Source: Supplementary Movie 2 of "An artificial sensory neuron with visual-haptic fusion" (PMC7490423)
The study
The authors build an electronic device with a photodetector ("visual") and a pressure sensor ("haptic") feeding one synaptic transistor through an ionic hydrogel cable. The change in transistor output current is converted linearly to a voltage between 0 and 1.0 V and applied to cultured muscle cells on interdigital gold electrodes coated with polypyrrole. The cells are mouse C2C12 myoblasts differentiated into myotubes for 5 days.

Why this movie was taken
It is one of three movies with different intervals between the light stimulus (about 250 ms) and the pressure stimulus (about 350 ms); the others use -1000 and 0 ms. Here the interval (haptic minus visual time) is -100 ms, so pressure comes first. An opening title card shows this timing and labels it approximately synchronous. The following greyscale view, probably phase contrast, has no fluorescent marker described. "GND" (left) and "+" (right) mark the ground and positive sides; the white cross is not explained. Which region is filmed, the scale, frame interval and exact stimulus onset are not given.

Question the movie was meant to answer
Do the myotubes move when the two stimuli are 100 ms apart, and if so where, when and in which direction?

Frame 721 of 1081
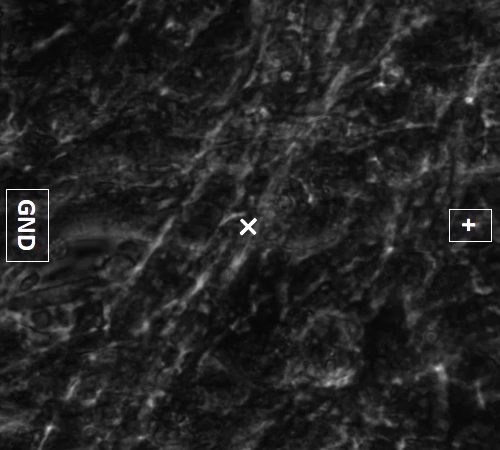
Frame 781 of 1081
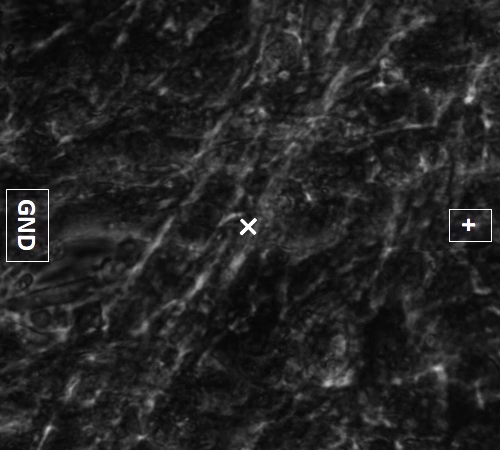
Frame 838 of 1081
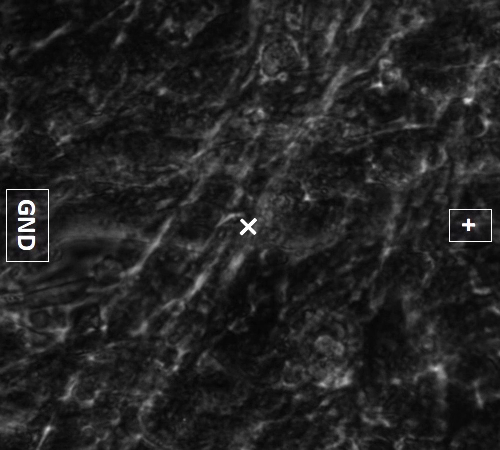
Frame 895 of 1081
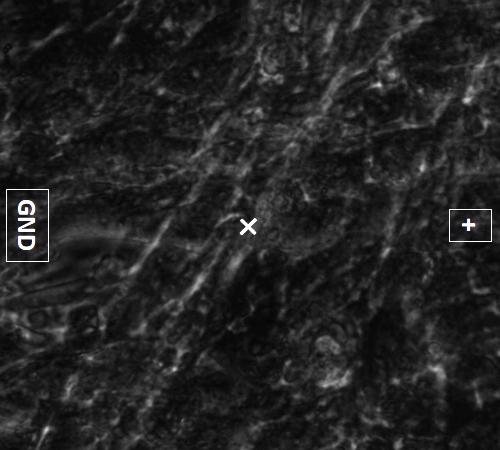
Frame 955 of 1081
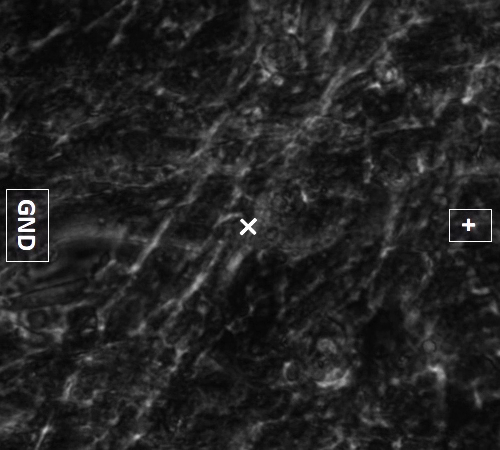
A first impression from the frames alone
The uneven slide may be a small rotation or magnification change rather than tissue strain. Seen: by the earlier notes' measurements, all fibres creep toward ground, upper ones about 1.1% and lower ones about 0.8% of the view's width, with about 0.5% apparent stretch along the field. The notes said a rigidly carried culture should move equally. That holds only for pure translation. A rigid rotation also makes displacement toward ground vary from the top to the bottom of the view, and a focus-linked scale change can mimic stretch. Inference: the gradient does not by itself show deformation or active pull. Only strain left after fitting translation, rotation and uniform scale would support muscle force. This decides whether the main response is mechanical.

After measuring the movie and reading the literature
Muscle sheet's uneven slide is not rotation
At 0.6 volts one cultured muscle layer creeps toward the ground electrode faster in some places than others; a turning image does not explain this and a zoom explains only part, but the fibres do not measurably shorten, so muscle contraction is not shown.

Could the uneven creep of the muscle layer at 0.6 V be only a small turn or zoom of the image?

What cannot be settled comes first. There is no fixed landmark, unstimulated recording, reversed polarity or contraction blocker, and all three movies show one field of one culture. The driving force is untested.

The creep is real. The sheet moves 4.7 px toward ground, about 5.3 px in the upper third and 3.8-4.4 px below the cross, more on the ground side than on the + side. It grows smoothly, with no twitch or recovery. It occurs in 2 of 3 movies, 0.6 and 1.0 V, but not at 0.2 V.

The reader's caution is sound: a gradient alone is not strain. The test goes against rotation for the full field. A turn requires the two cross gradients to cancel; their sum is 5.7e-3 [4.1,7.4], and rotation explains 1.5% of the unevenness. This is carried mainly by the left and upper field; the lower half alone would allow rotation. Scale does better, but rotation plus scale reaches only 22% against 38% for an affine fit, which also predicts held-out blocks better. Imposed turns, zooms and shears were recovered. Even after the affine part is removed, residual maps repeat between movie halves and between 0.6 and 1.0 V. The reader's refutation condition, residual strain above tracking error, is therefore met.

That is not muscle force. With fibres at 44-48 degrees, axial strain is zero to slightly positive. At 0.2 V, without slide, the same field already has 0.80 px of local motion, against 1.16 px, and distortion of about 1.5e-3, against 3.4e-3; its residual also repeats weakly. Part of the distortion is therefore probably ordinary cell motion (inference). At 1.0 V rotation is real but explains 10%. A possible seam near x=250 was tested and did not remove the gradients.

Stage drift is argued against, not excluded, by the missing slide at 0.2 V and the opposite motion of published Regions I and III. The uniform stretch may be magnification or areal stretch.

The paper already plots this: Fig. 3e is this field, faster at upper left; Supplementary Fig. 13 gives the dose curve; Supplementary Fig. 12 shows a maintained voltage step. It calls the motion shrinking. C2C12 contraction elsewhere used strong pulses, and polypyrrole deforms below 2 V, so passive carriage is a live, untested alternative.

Verdict: observation confirmed; caution justified; rotation rejected for the full field, scale partial; non-rigid creep likely, contraction not shown.

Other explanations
1. Rotation explains the top-bottom gradient: about 4%. Full-field sum test fails; 1.5% of variance. Against my reading: the lower half alone is compatible with rotation, and at 1.0 V rotation is -2.35 [-3.2,-1.2] e-3, 10% of variance.
2. Magnification or focus change: about 35% for a share, 5% as whole cause. Isotropic term 3.9 [3.0,4.7] e-3 is real; sharpness ratio flat at 0.492-0.498, but du/dx and dv/dy differ. Areal stretch gives the same term, so unresolved.
3. Stage drift carries the common translation: about 15%. No landmark; but no slide at 0.2 V, and published Regions I and III move oppositely, if filmed together.
4. Ordinary local cell motion produces most of the distortion: about 25%. 0.80 px rms and distortion of 1.5e-3 already at 0.2 V; it does not explain the x gradient seen only with the slide.
5. Active contraction as main cause: about 15%. No axial shortening or twitch.
6. Passive drag (electro-osmosis, electrode reactions, polypyrrole deformation): about 40% in some mix; untested.
7. Stitching seam: about 4%. A dy step of 0.7 px near x=250, upper rows, appeared in two movies, but a step term fits only -0.05 px in dy and du/dx stays 7.4e-3.
8. Static ghost: about 5%; lag against match quality has opposite signs in the 0.6 and 1.0 V movies.
Shares overlap and do not sum to 1.

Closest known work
NEAREST: PMC7490423 (opened; source): same field, direction, dose dependence and uneven speed map. Left as new: only the separation of rotation, scale and non-rigid terms and the absence of axial shortening, in one field.
PMC3534077 (opened, selected passages): C2C12 myotubes contract to 50 V, 3 ms pulses at 1 Hz; pulsed contraction, not slow creep under a held low voltage.
PMC6418990 (opened, selected passages): polypyrrole actuators deform by ion exchange below 2 V; makes passive electrode actuation possible, no such cell sheet.
PMC11117532 (opened, selected passages): ionic microactuators for cell stimulation; its reference list includes polypyrrole microactuators stimulating epithelial cells; purpose-built devices.
Not opened, search result only: PMC13097529 (polypyrrole wire actuators for cells), PMC11892904 (separating drift from deformation in battery microscopy), PMC4598171 (cathode-directed migration of fibroblasts).

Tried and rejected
Pure rotation (full-field sum test; not decisive in the lower half). Scale alone (held-out 1.175 vs affine 1.048). Splices: difference peaks at 769 and 961 occur in all three movies, consistent with encoder key frames. Focus change. Fixed landmark: upper-left ring matched poorly in the 0.6 and 1.0 V movies and no static region beyond overlays was evident. Stitching seam: my first report said no shared row or column step; that was wrong. Rows near 385 (cols 270-435) and columns near 440-444 have intensity steps in both the 0.6 and 1.0 V movies, and a check found dy steps of 0.7 px near x=250 in upper rows and dx steps of -0.5 and -0.3 px near y=385. A step term at x=250 does not remove the gradients; y=385 and x=440 were not modelled. First fibre angle (38-40 degrees) included overlays; masked value is 42-48 across 0.6 and 1.0 V. Recording order not established.

